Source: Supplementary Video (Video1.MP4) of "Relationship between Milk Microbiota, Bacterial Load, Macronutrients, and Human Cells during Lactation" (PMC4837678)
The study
The authors collect breast milk from healthy Spanish mothers at the colostrum, transition and mature stages. They measure bacterial load by qPCR, bacterial composition by 16S sequencing, and nutrients and human cell counts. They also use cell sorting and microscopy to study how bacteria are distributed in the milk fluid.

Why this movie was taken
It accompanies the microscopy of bacteria and human cells in milk. It is a single-panel, greyscale time-lapse that looks like transmitted light, with no fluorescent marker apparent. The caption calls the filmed cell a human milk immune cell; the authors identify immune cells by shape and size. The large granular body right of centre is presumably this cell; the smaller objects are not labelled. Scale bar 5 µm (red, lower left). No clock is printed; the frame interval, donor, milk stage, sample preparation and microscope settings for this movie are not stated.

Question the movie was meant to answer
What can be seen at and around the human cell over time, and does anything there change position or not?

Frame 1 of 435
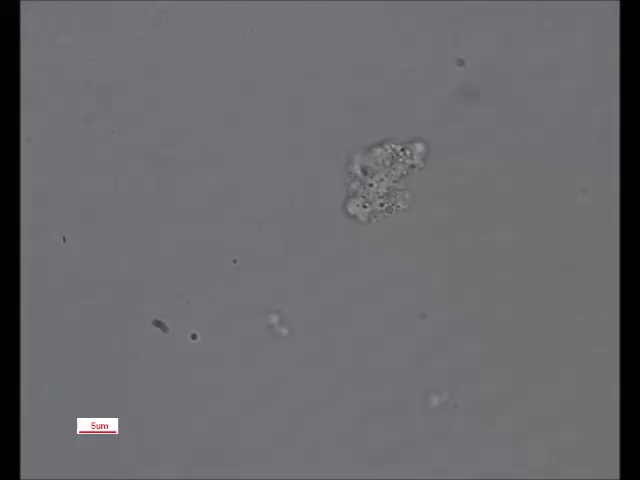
The system is a human immune cell suspended in milk fluid, among much smaller bodies that may include bacteria, fat globules and casein or cell debris. Milk carries macrophages, neutrophils and lymphocytes from the mother; in other work, its phagocytes crawl by actin-driven protrusion, engulf microbes and lipid, and often become packed with droplets and vesicles. Milk bacteria can float free or associate with such cells, and the movie can test which objects wander, which stay put, and whether the cell itself moves.

At the start the cell is about 15 µm long and 10–11 µm wide, irregular and lobed, with smooth, clearer bulges at opposite ends that could be protrusions or blebs. Its interior is crowded with refractile granules and several dark or ring-like inclusions up to about 1 µm wide, which are probably lipid droplets or phagosomes. A separate bright spot about half a micrometre wide, with a dark lower edge, sits at the cell margin in the notch between the upper and lower lobes; it could be a granule, a globule or a bacterium, inside or on the surface. No nucleus is distinguishable. In other work almost all milk cells are granular with many fat inclusions, and macrophages are hard to tell from secretory epithelial cells by form alone (PMC8462275), so cell type and viability remain open.

Away from the cell, a rod-shaped body 2–3 µm long and a shorter one near 1 µm have bacterial dimensions, while the round bodies near 1 µm could be cocci or small fat globules. Blurred bodies seem to lie at other depths. One frame cannot show whether any of these are swimming, diffusing or attached, or whether some are dirt in the light path rather than part of the milk.

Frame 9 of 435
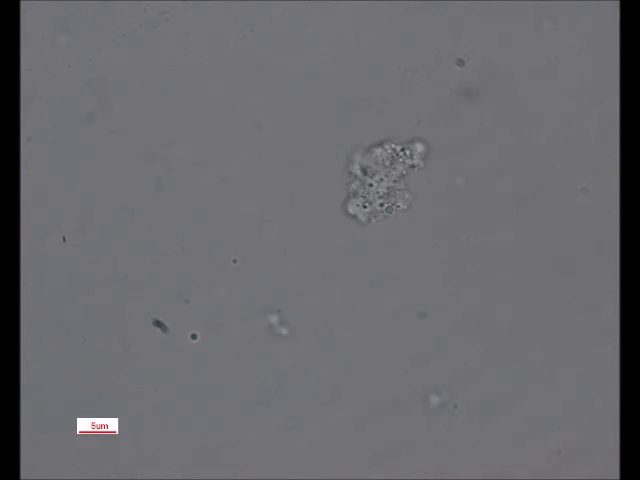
The immune cell and its neighbours give no new information here, because this stretch appears to repeat a single recorded moment that only sharpens as the compression refines it. The cell's lobed outline, both clear bulges, the large inclusions and the bright body in the notch between the lobes are therefore unchanged by construction, and the darker look of the ring-like inclusion near the lower edge is part of the same sharpening.

The stillness of the small bodies cannot yet be read as biology. A free particle about 1 µm wide in watery fluid diffuses roughly a micrometre in a second, so later moments should separate loose bodies from those stuck to the glass or held by the surrounding material. Nothing so far bears on whether the cell or the possible bacteria are alive.

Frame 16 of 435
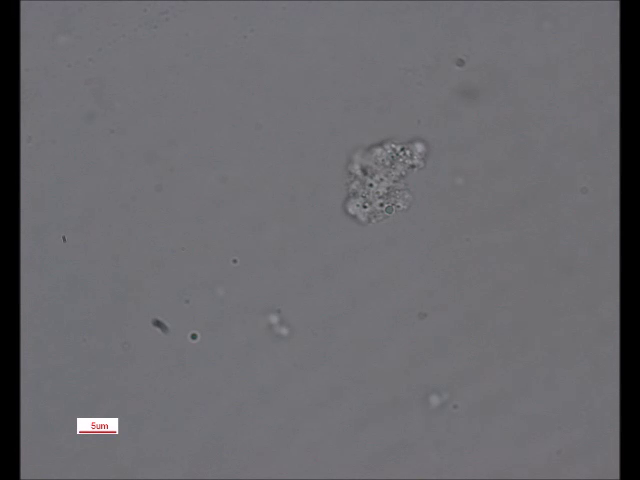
The bright body in the notch between the two lobes has shifted by about 0.15 µm, the first movement in the system, while the rest of the immune cell holds still. The cell keeps its lobed outline and both clear bulges, so it is neither crawling nor extending toward the nearby bodies, and its larger inclusions keep their spacing. One small step could be thermal wandering of a loose granule or surface particle, or a tug from the cell; it needs repeating before it means anything. In other living phagocytes, granules and phagosomes jostle thermally and are carried along microtubules, often within seconds, so the stillness of the other inclusions means either that little time has passed or that the cytoplasm is inactive or tightly packed.

Outside the cell, the rods and sharply focused round bodies stay in place, and so do the blurred bodies, including the bright pair, which appear to lie at another depth. Sticking to a single glass surface would not easily explain stillness at several depths. A very short interval, attachment to both slide and coverslip, or a preparation that restrains particles throughout would fit better, though some of these spots could be dirt in the optics.

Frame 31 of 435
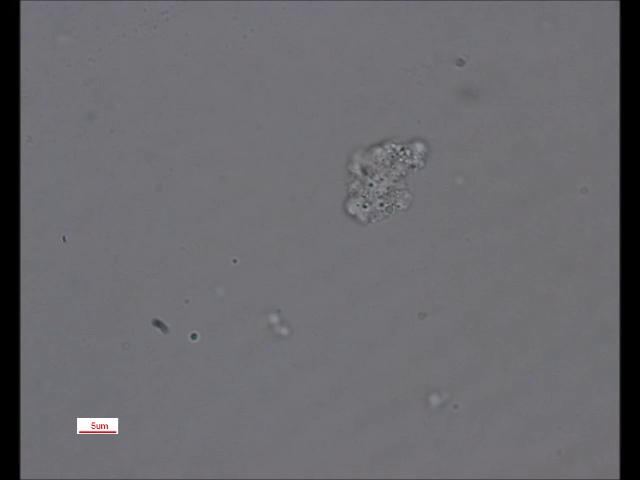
The immune cell still neither crawls nor takes anything up: both clear bulges keep their size, and the large inclusions, including the ring-like one near its lower edge, hold their spacing. Slight softening of the fine granules is no larger than compression would produce, so it is not evidence of granule traffic.

The bodies outside the cell also keep their places, and both rods keep their orientation. This begins to weaken the idea that too little time has passed. If the movie was recorded at an ordinary video rate, which is a guess, this interval lasts about half a second. A free 1 µm body should then wander roughly half a micrometre even in milk somewhat thicker than water, enough to see here. The possible bacteria and globules are therefore probably restrained, by adhesion or by the preparation, unless the recording was much faster. Restraint would also hide any swimming ability, and the cell's viability remains open.

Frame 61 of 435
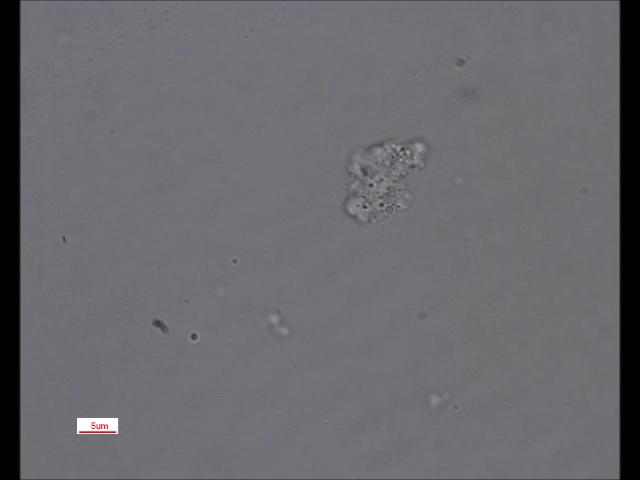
The bright body in the notch between the lobes moves about 0.2 µm deeper into the notch and then back, while everything else in the immune cell holds still. A body that steps and returns, rather than travelling, is probably jiggling thermally on a tether or inside a small pocket at the cell margin, though an active tug cannot be excluded from two steps. It could be a granule just under the membrane, a fat globule or bacterium on the surface, or a small trembling protrusion.

The cell again neither crawls nor engulfs anything: its outline, both clear bulges and the ring-like inclusion near its lower edge are unchanged. The fine granules in the lobe beside the upper bulge keep their arrangement, and the small differences in their contrast are no larger than elsewhere in the cell. The round bodies outside stay in place. This interval is twice as long as the last, so their continued stillness adds weight to their being held by adhesion or by the preparation, though the real time remains unknown.

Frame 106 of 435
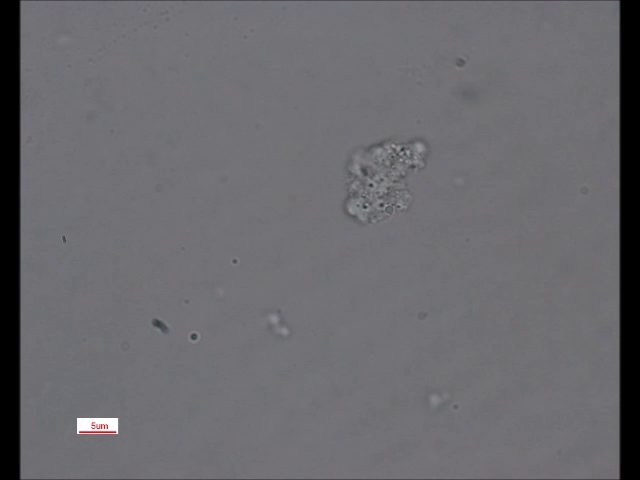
The bright body in the notch between the lobes keeps jiggling in place, shifting 0.1–0.2 µm one way and another without net progress, while the immune cell around it stays put and takes nothing up. Repeated steps with no direction argue against transport along a cytoskeletal track and fit thermal motion of something loosely held at the cell margin. Compression cannot explain it, because a dark edge moves with the bright spot and granules a micrometre away do not move. Such motion needs no living cell, so it says nothing about viability.

The fine granules in the lobe beside the upper bulge hold their arrangement, and the larger inclusions, including the ring-like one near the lower edge, hold their positions, so the looseness is confined to this one body. Its jiggling also shows that enough time passes for a small particle to diffuse. The round bodies outside nevertheless keep their places, which supports their being held by adhesion or by the preparation.

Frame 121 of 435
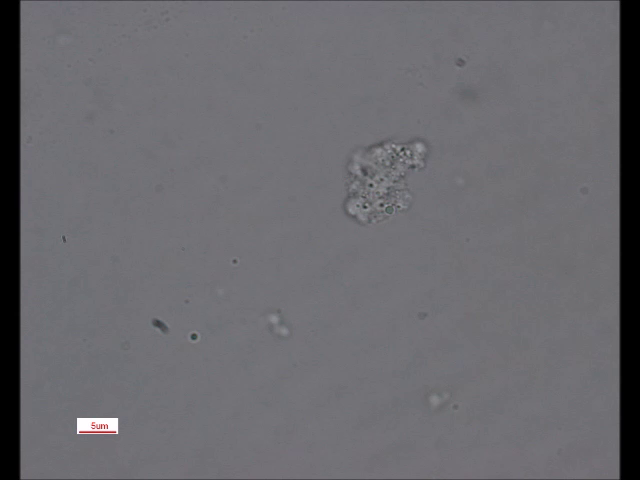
The bright body in the notch between the lobes shifts about 0.14 µm toward the cell interior over this short interval, another small step within the range it has already covered. The immune cell itself neither crawls nor takes anything up: both clear bulges, the fine granules beside the upper bulge and the large inclusions, including the ring-like one near the lower edge, stay where they were.

Outside the cell, the round bodies stay put, and both rods keep their position and angle, so the possible bacteria still show neither swimming nor free diffusion. The faintest bodies in the surrounding fluid look paler without shifting, which is probably compression rather than drift out of focus. Restraint by adhesion or the preparation remains the likelier reading, and viability is still unresolved.

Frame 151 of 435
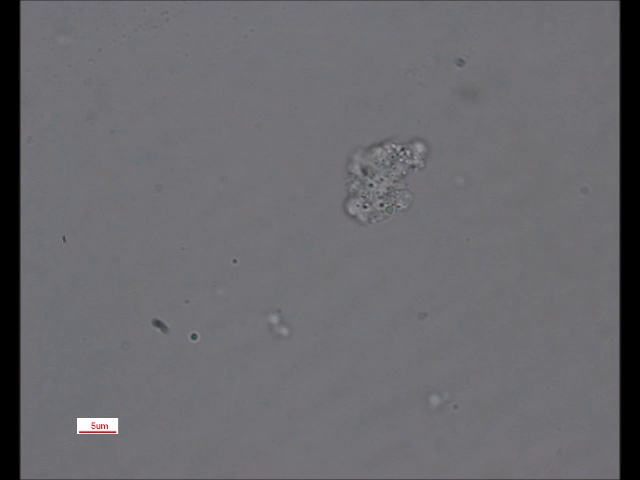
The bright body in the notch between the lobes swings back outward by about 0.2 µm and then shifts a further 0.1 µm, so the earlier inward step was not the start of an uptake. It remains at the cell margin, and no other body reaches or leaves the immune cell's surface. Both clear bulges, the fine granules beside the upper bulge and the larger inclusions, including the ring-like one near the lower edge, hold their places.

Outside the cell, the faint bodies that paled earlier regain contrast at the same spots, which supports compression rather than movement in depth. The blurred bodies also stay equally blurred, so none visibly sinks or rises, though a 1 µm fat globule would float up only a few hundredths of a micrometre per second, too slowly to notice over a short recording. The missing sideways diffusion of the round bodies therefore remains the better evidence that they are restrained.

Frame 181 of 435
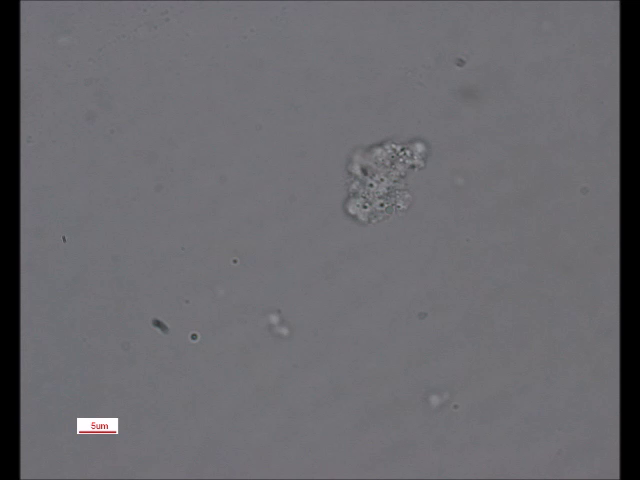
The bright body in the notch between the lobes makes one of its larger excursions, about 0.28 µm inward, and still comes no closer to being engulfed. The immune cell otherwise holds its shape and place, with its outline, both clear bulges, fine granules and larger inclusions unchanged. The ring-like inclusion near the lower edge looks fainter but keeps its position and size, and the dark inclusions and a round body outside the cell pale at the same moment, so a slight change of focus is likelier than emptying, fusion or expulsion.

The accumulated stillness says something limited about crawling. If this is ordinary video rate, which is a guess, about six seconds have passed since the start. Neutrophils crawling at roughly 10–20 µm per minute in other work (about 21 µm per minute in microchannels, PMC6177179) would cover 1–2 µm, which should be visible, whereas a macrophage moving near 1 µm per minute would barely shift. Fast crawling is therefore unlikely here, but slow migration, cell type and viability remain open. The round bodies also stay put, still consistent with restraint.

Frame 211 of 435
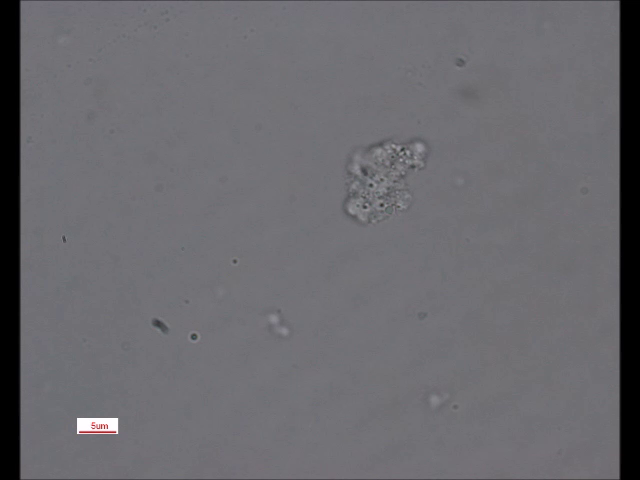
The immune cell still does not crawl, capture or release anything, and its clear bulges keep their size and smooth edges. That begins to bear on what the bulges are. In other work, a dynamic bleb swells over roughly 10–30 seconds and retracts over one to two minutes (PMC4632591). At ordinary video rate, still a guess, about seven seconds have now passed, so a rapidly swelling bleb would probably show. A slowly retracting bleb, a stable bleb on an inactive or dying cell, or a resting protrusion remains possible.

The bright body in the notch between the lobes stays on the inner side of its range and moves less than 0.1 µm, a quiet spell within its jiggling. The fine granules beside the upper bulge and the larger inclusions stay fixed. Outside the cell, the round bodies keep their places relative to the cell, so restraint remains likely and viability unresolved.

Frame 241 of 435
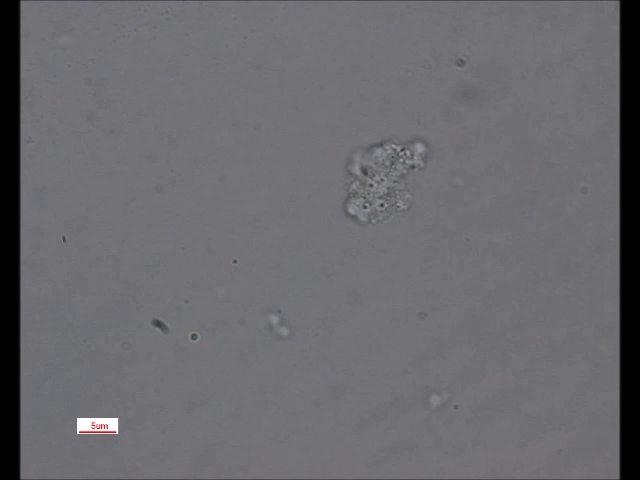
The bright body in the notch between the lobes makes its widest swing so far, about 0.35 µm outward toward the fluid, yet stays beside the cell. Whatever holds it therefore allows a few tenths of a micrometre of play and no more. The immune cell neither crawls nor takes up anything, and its bulges, fine granules and large inclusions keep their places relative to one another.

A tiny drift of the whole preparation now offers a test of which bodies belong to it. The cell, a sharp round body, small dots and the blurred bright pair have shifted together by roughly 0.05–0.08 µm, so they probably share one preparation, moved as a block. Both rods, and a round body beyond the upper lobe, do not follow. They are therefore probably dirt in the light path rather than bacteria in the milk, and the rods' failure to turn or swim no longer says much about microbes. The alternative, rods stuck to a glass surface while everything else slides past, would need cell and bodies at several depths to slip equally. The round bodies that do travel with the cell remain good evidence of restraint.

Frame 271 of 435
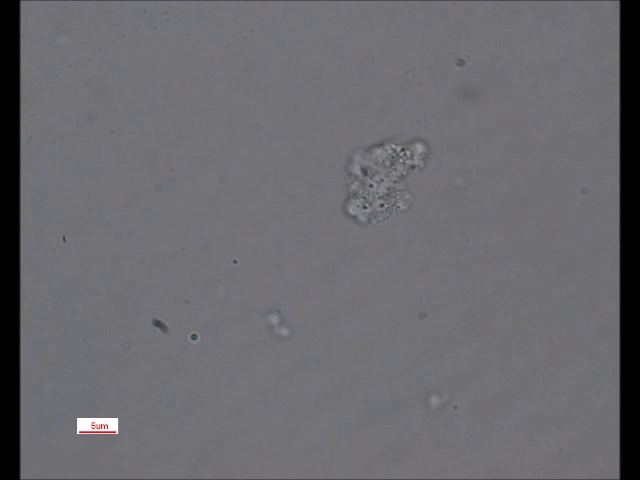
The bright body in the notch between the lobes moves about 0.2 µm back toward the cell and settles there, while the immune cell neither crawls nor closes around it. Its clear bulges, fine granules and larger inclusions, including the paler ring-like one near the lower edge, stay put.

The lack of uptake says little about whether this cell can engulf microbes. Phagocytosis begins when receptors on the cell touch a particle, and apart from the notch body the nearest outside bodies lie about 5 µm or more from its edge, some at another depth. Since the cell is not crawling and those bodies are probably restrained, they never meet it. The notch body is the one candidate for contact. If it is a particle bound to the surface, no cup visibly forms around it; if it is a granule under the membrane, there is nothing to engulf. Unlabelled light cannot decide, nor show whether microbes taken up before filming lie among the inclusions.

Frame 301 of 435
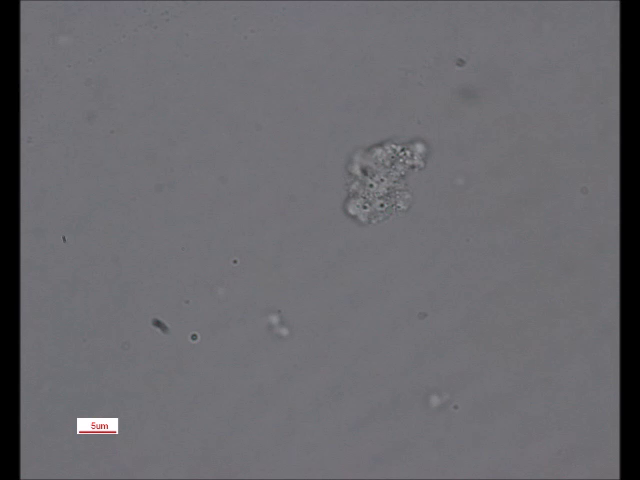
The immune cell again neither crawls nor takes anything up, and the longer record now says more about traffic inside it. Its larger inclusions keep the spacing they had at the start to within about 0.02 µm. In other living macrophages, phagosomes near 1 µm wide move at about 2.4 µm per minute during active runs (PMC5719076). At ordinary video rate, still a guess, about ten seconds have passed, so one such run would have displaced an inclusion by about 0.4 µm, which should be plain. Sustained transport of these inclusions is therefore unlikely. The cell may be cooled, resting, tightly packed or dead, and the movie cannot choose between these.

The ring-like inclusion near the lower edge is now much fainter but lies at the same spot. A round body outside the cell and the dark inclusions have paled with it, so a slow loss of focus is likelier than a change in the inclusion itself. The bright body in the notch swings about 0.24 µm inward, still jiggling within its old range. The round bodies outside stay fixed relative to the cell, consistent with restraint.

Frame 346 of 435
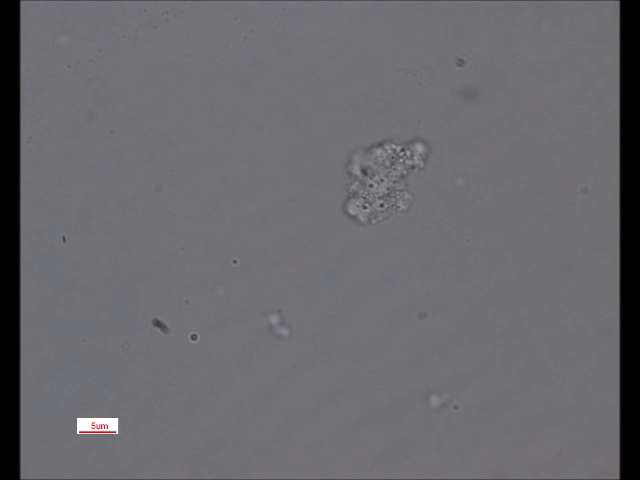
The immune cell still neither crawls nor takes anything up, and it shows no sign of breaking down. Its outline and both clear bulges persist, with no visible swelling, collapse or release of granules into the fluid. In other work, a cell that ruptures under osmotic stress or during lytic death can swell and burst within seconds to minutes, so this one is not visibly lysing now. An intact-looking edge does not prove that the membrane is sealed or the cell alive, because a fixed or already dead cell can keep its shape.

The bright body in the notch between the lobes is lively here, shifting about 0.2 µm at each new moment and ending near the outer side of its range without leaving. The fine granules beside the upper bulge and the larger inclusions remain fixed. The round bodies outside neither drift together nor scatter relative to the cell. No streaming fluid visibly carries them, which fits restraint, a very still preparation, or both.

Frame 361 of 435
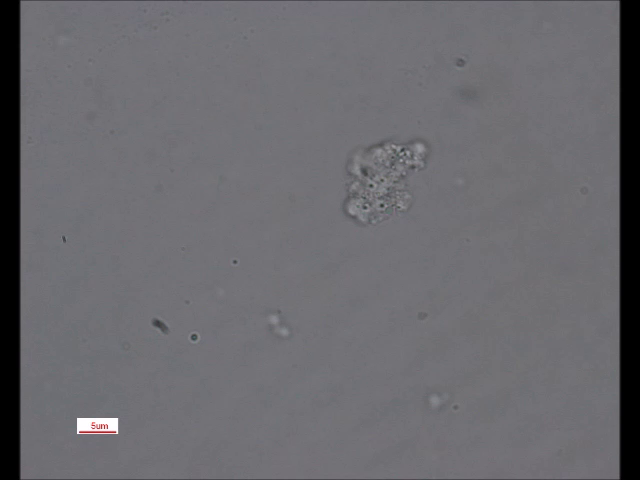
The immune cell again does not crawl or take anything up over this short interval. Both clear bulges, the fine granules and the larger inclusions hold their places, and the bright body in the notch between the lobes makes one more step of about 0.17 µm inside its usual range. The faint bodies in the fluid beside the cell also keep their positions, so nothing approaches its surface.

The two rods keep their length, position and angle, but this says nothing about bacterial growth. Even fast-growing bacteria in other work take about 20 minutes to double, so a rod 2–3 µm long would lengthen by only about 0.02 µm over the roughly twelve seconds elapsed at ordinary video rate, still a guess. More importantly, the preparation has by now drifted about 0.09 µm with the cell and the round bodies, and the rods have not gone with it, which strengthens the view that they are dirt in the light path.

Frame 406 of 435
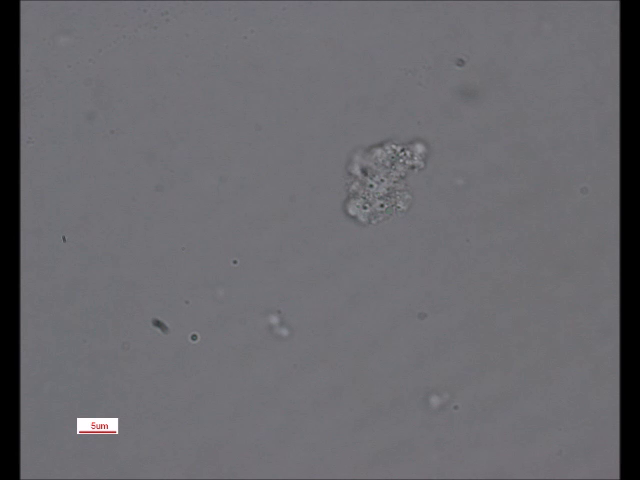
The bright body in the notch between the lobes keeps jiggling in steps of 0.15–0.25 µm, and its confinement is now informative. A free body half a micrometre wide in watery fluid would wander 4–5 µm along each axis in the thirteen or so seconds elapsed at ordinary video rate, still a guess, yet this one has stayed within about 0.35 µm. It returns as easily as it leaves and shows no memory of its last step, as expected for thermal motion on a soft tether or in a small pocket. A granule in a vacuole under the membrane, a particle bound by a few flexible links, or a short trembling protrusion could each do this, alive or dead.

The immune cell otherwise neither crawls nor takes anything up. Its outline, both clear bulges, fine granules and larger inclusions hold their places, and the ring-like inclusion near the lower edge remains faint at its old spot, as it would if slightly out of focus. The round bodies outside stay fixed relative to the cell, still consistent with restraint. Viability remains open.

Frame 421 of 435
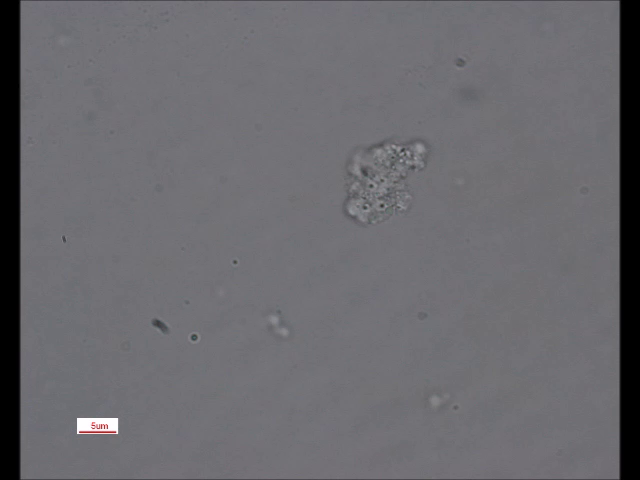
The immune cell still neither crawls nor takes anything up. Both clear bulges, the fine granules and the larger inclusions stay in place. The bright body in the notch between the lobes shifts by about 0.13 µm and looks dimmer, probably because it also moves slightly in depth or the compression softens it.

The cell's unchanging outline raises a separate point. In other work, cortical tension rounds up a resting immune cell in suspension, and a deformed neutrophil recovers its round shape over tens of seconds to a minute. This cell instead keeps the deep notch between its upper and lower lobes. Adhesion to the glass, a stiffened or dead cortex, or a clump of more than one cell or fragment could each maintain that shape, although about fourteen seconds at ordinary video rate, still a guess, may be too short to see slow rounding.

Outside, the round bodies stay fixed relative to the cell, still consistent with restraint, while both rods still fail to follow the slow shared drift of about 0.12 µm.

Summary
Maternal immune cells share milk with bacteria and fat globules, and its phagocytes can crawl and engulf particles they touch. From frames 1 to 421, this lobed cell, about 15 µm long and 10–11 µm wide, neither crawled nor visibly captured anything. Its two clear bulges, notch, fine granules and larger inclusions kept their places relative to one another. One thing did move: a bright body about half a micrometre wide at the cell margin, in the notch between the lobes, jiggled throughout in steps near 0.2 µm without leaving a range of about 0.35 µm.

The cell and most surrounding round bodies drifted together by about 0.12 µm, as a block, and otherwise held their spacing, so no swimming or free diffusion was seen. The two rods did not share that drift and are probably dirt in the light path. The movie holds only 29 separate moments, each shown for 15 frames. At ordinary video rate, a guess, they span about 14 seconds. Restraint by adhesion or preparation is then likely for the bodies around the cell, but viability remains open.

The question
The movie answers the question partly. It shows a granular cell with bulges and inclusions, and separate round bodies around it that keep their positions relative to the cell to about 0.01 µm, as frames 1, 61, 181, 301 and 421 show. What changes position is the bright notch body, clearest between frames 226, 241 and 256: it swings outward and back while granules a micrometre away stay still. Its motion is confined and undirected, so it looks thermal rather than carried. The movie cannot say whether it is a bacterium, globule, granule or small protrusion, or whether it lies inside or on the cell, because it lacks labels, depth and a known frame interval. The rods should not be counted as milk bacteria on this evidence.

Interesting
1. The notch body is the only part of the cell that jiggles. Confidence in the motion is high, because its bright and dark parts move together and its steps are about ten times those of nearby granules; its identity is unknown. A DNA or bacterial probe, a membrane dye and fast z-stacks would show what it is and which side of the membrane it occupies.

2. The ring-like inclusion near the lower edge fades, with flickers, between about frame 181 and the end but keeps its place. The cell's dark inclusions and a round body outside pale in step with it, while the rods do not. A slow focus drift is therefore the likely cause, with moderate to high confidence, rather than emptying or fusion. A focus-locked recording or z-stack would test this.

3. The rods, and a round body beyond the upper lobe, stay fixed while the cell and other bodies drift and lose focus. They are probably dirt in the optics; rods stuck to one glass surface are less likely. Moving the stage by a few micrometres during recording would settle it, and inert beads in the same preparation would test whether the remaining bodies are restrained.

